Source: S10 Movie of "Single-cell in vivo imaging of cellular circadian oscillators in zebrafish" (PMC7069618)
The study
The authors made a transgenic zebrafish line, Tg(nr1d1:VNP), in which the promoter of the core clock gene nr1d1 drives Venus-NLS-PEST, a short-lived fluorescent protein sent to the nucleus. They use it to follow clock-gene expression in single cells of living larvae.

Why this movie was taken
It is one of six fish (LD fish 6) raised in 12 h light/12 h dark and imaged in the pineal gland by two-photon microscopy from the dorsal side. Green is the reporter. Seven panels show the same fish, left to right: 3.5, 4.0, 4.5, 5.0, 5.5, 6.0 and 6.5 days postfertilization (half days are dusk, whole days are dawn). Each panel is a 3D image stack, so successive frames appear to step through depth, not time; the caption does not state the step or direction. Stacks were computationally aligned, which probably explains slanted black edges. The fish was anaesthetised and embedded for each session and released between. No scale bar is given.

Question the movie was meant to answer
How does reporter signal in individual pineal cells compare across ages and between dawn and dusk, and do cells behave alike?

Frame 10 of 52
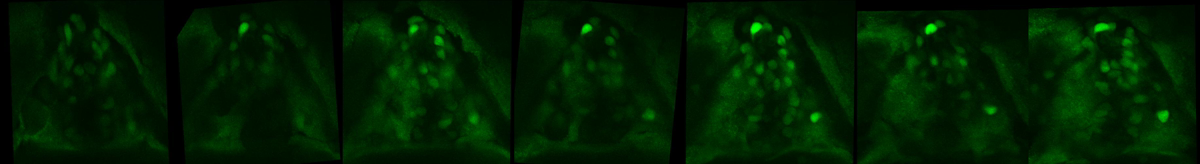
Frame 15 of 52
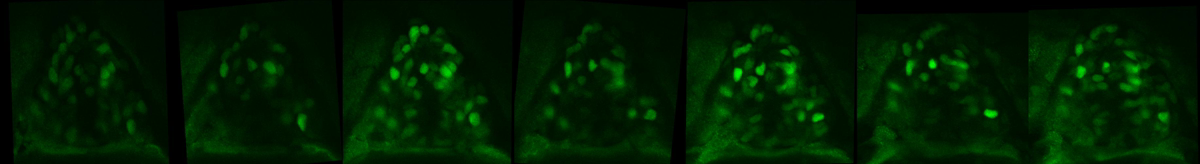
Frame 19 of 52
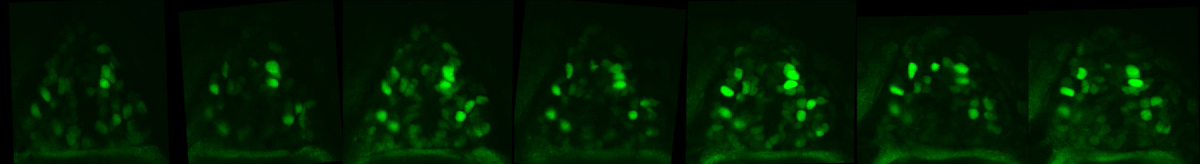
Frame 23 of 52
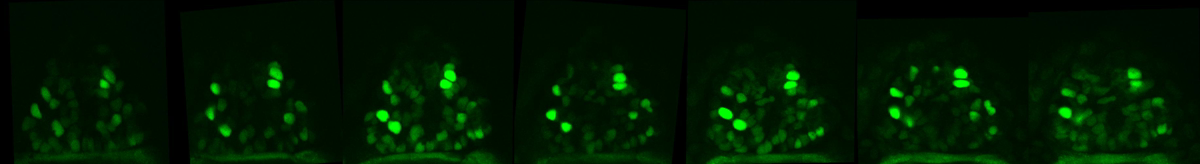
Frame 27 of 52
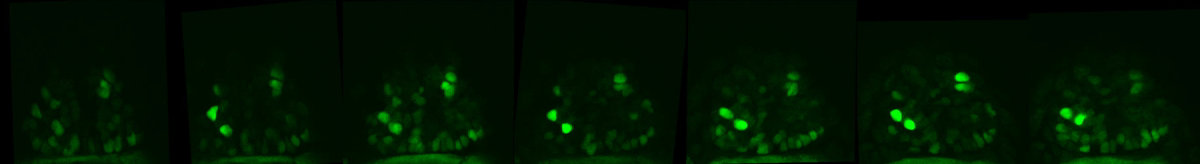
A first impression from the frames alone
Neighbouring pineal cells seem to run on two dusk-dawn regimes: dim cells swing strongly, unclipped strong cells stay nearly flat. Seen: many dim nuclei that are obvious at 4.5 and 5.5 days (dusk) are faint or undetectable at 4.0, 5.0 and 6.0 (dawn), while strong cells in the same planes stay obvious. By the earlier notes, compared at each cell's own peak plane, the unclipped strong nucleus on the flank loses about 5% from 4.5 to 5.0 days while typical dim nuclei about halve. Known: Venus-PEST turns over quickly, so dawn signal implies fairly recent promoter output. Inference: strong cells may carry a high non-rhythmic nr1d1 drive, for example a cell-type enhancer or a direct light input, under a similar absolute oscillation. Alternatives are a phase midway between the two sampling times, slower Venus degradation when the PEST pathway is saturated, or display clipping.

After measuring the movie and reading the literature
Bright pineal clock cells look flat: already reported
In the light-sensing pineal gland of one young zebrafish, dim cells' clock reporter roughly halved from one dusk to the next dawn while some of the brightest cells (4 of 11 measurable ones) changed by 10% or less; the paper already reports this kind of difference, and image clipping accounts for much of the flatness seen here.

The pineal photoreceptors of larval zebrafish carry a clock reporter that is high at dusk and low at dawn. The first reader noticed that dim nuclei swing strongly while strong neighbours barely change, and proposed that strong cells carry a large non-rhythmic drive.

The contrast is partly there, but not as two regimes. Dim cells fall to about 0.5-0.6 of dusk around 5.0 days and less around 6.0. Of eleven strong, unclipped cells, four change by 10% or less and five lose 30-59%. When each dawn is compared with the dusks on both sides, strong unclipped and dim cells dip alike at 5.0 days (0.60, n=5, versus 0.62, n=112). Across the whole series of 145 unclipped cells, relative swing does not depend on brightness and absolute swing grows with it. The consistently flat cells are those at the display ceiling (0.93-1.04, 8 to 12 per transition), where a swing could be hidden. Developmental rise helps only partly: three of the six flatter cells rise by a third or more into the next dusk.

Other movies disagree with each other. In the two-hourly fish (S18), unclipped cells have similar absolute rhythms across brightness (25 cells, three bins), so the fractional rhythm falls as brightness rises. It weakens but remains after background subtraction in 20 cells, where the brighter half also peaks 1.4 h later. Only 37 of 115 detections were tracked there, and light from neighbours could mimic the effect. In S5, unclipped strong cells swing like dim ones in three of four transitions. One dark-raised fish (S19) brightens without a dusk-dawn rhythm.

The paper already reports the idea. It contrasts cells with rising baseline and cells with robust oscillation, plots rod-like cells as bright and nearly flat, and finds at two-hour sampling that the brighter cluster has lower relative amplitude without a phase difference. S18 is one of its own fish. My single-fish fits do not reproduce its pooled negative correlation of rise and oscillation. A reviewer asked about saturation; the authors replied that no cells saturated in this series. The clipped plateaus in S10 make that worth checking in raw data, which I could not do.

What is seen is heterogeneity, clipping, and in one fish a lower fractional swing at higher brightness. The cause of the high baseline - promoter input, light, or slower reporter loss - is untested. A similar inverse relation is known across mouse liver genes. The finding is real in part and already published.

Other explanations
1. Clipping. For: flattest cells are clipped; a cell at twice the ceiling with true ratio 0.55 would read 1.00 (arithmetic). Against as the whole account: 4 of 11 unclipped strong cells at 0.90-0.99 and the S18 trend without clipped cells. Matters in S10: 85%. Inference only: the 13-14.5 floor times 16 is about 210-230, near the floor I read by eye off Fig 3c (about 200-250), so 255 may be the detector ceiling; this would conflict with the authors' reply and is unverified.

2. Developmental rise hiding the dip. For: detrending removes the strong/dim difference at 5.0 d. Against: only 3 of 6 flatter cells rise by a third or more, and 2 of 5 swinging cells rise too. Contributes: about 60%.

3. Phase between dawn and dusk. Against: in S18 peaks are 10.4, 10.2, 10.9 h by bin; the S3 Fig legend says no significant difference. For: phase correlates with mean (rho 0.52, n=28), and with local background removed the bright half peaks 1.4 h later (11.6 versus 10.2 h). Main cause: about 10%.

4. Slower Venus-PEST loss in bright cells. The same small late shift is compatible; no half-life data. About 15%.

5. Neighbour light as a constant pedestal in crowded S18. Would mimic equal absolute amplitude; correlation falls from -0.62 to -0.53 with local background removed, so not excluded (about 25%).

6. Depth, tilt or session brightness. S5 dawn ratios above 1 at 4.0 and 5.0 d and uneven 6.0 d results in S10 make single transitions unreliable.

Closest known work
PMC7069618 (source, opened): nearest. Same line, same fish series, same effect; its Fig 3 pools the six LD fish including this one, and its Fig 4 includes LD fish 8 (S18). It does not test enhancer, light input or half-life. What is left as new: only that absolute amplitude looks similar across brightness in S18 (25 cells, one fish), and that clipping may inflate the published relation.

PMC4978467 (Westermark 2016, opened): mouse liver circadian promoters show a negative correlation of mean transcriptional activity with relative amplitude (rho -0.28). Same relation, but across genes, not cells.

PMC4299496 and PMC3315561 (single-cell fibroblast clock reporters): search abstracts only, not opened.

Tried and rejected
Affine ICP matching was too loose (15-26% of nuclei within 3 units) and was replaced by local tracking. A two-population split was sought by brightness bins in S10 and S5 and not found among unclipped cells. The paper's negative A-B correlation was sought in my unclipped cells and not reproduced (-0.03 in S10, +0.55 in S5, -0.19 in dark-raised S19). Raising the S18 tracking threshold kept the same 20 cells, so it is not a separate test. Antiphase bright cells, suggested by S5 rising into 4.0 and 5.0 d, were not pursued: dim cells there rise too. The 2021 correction (PMC8366988) did not come up in search and was not opened.

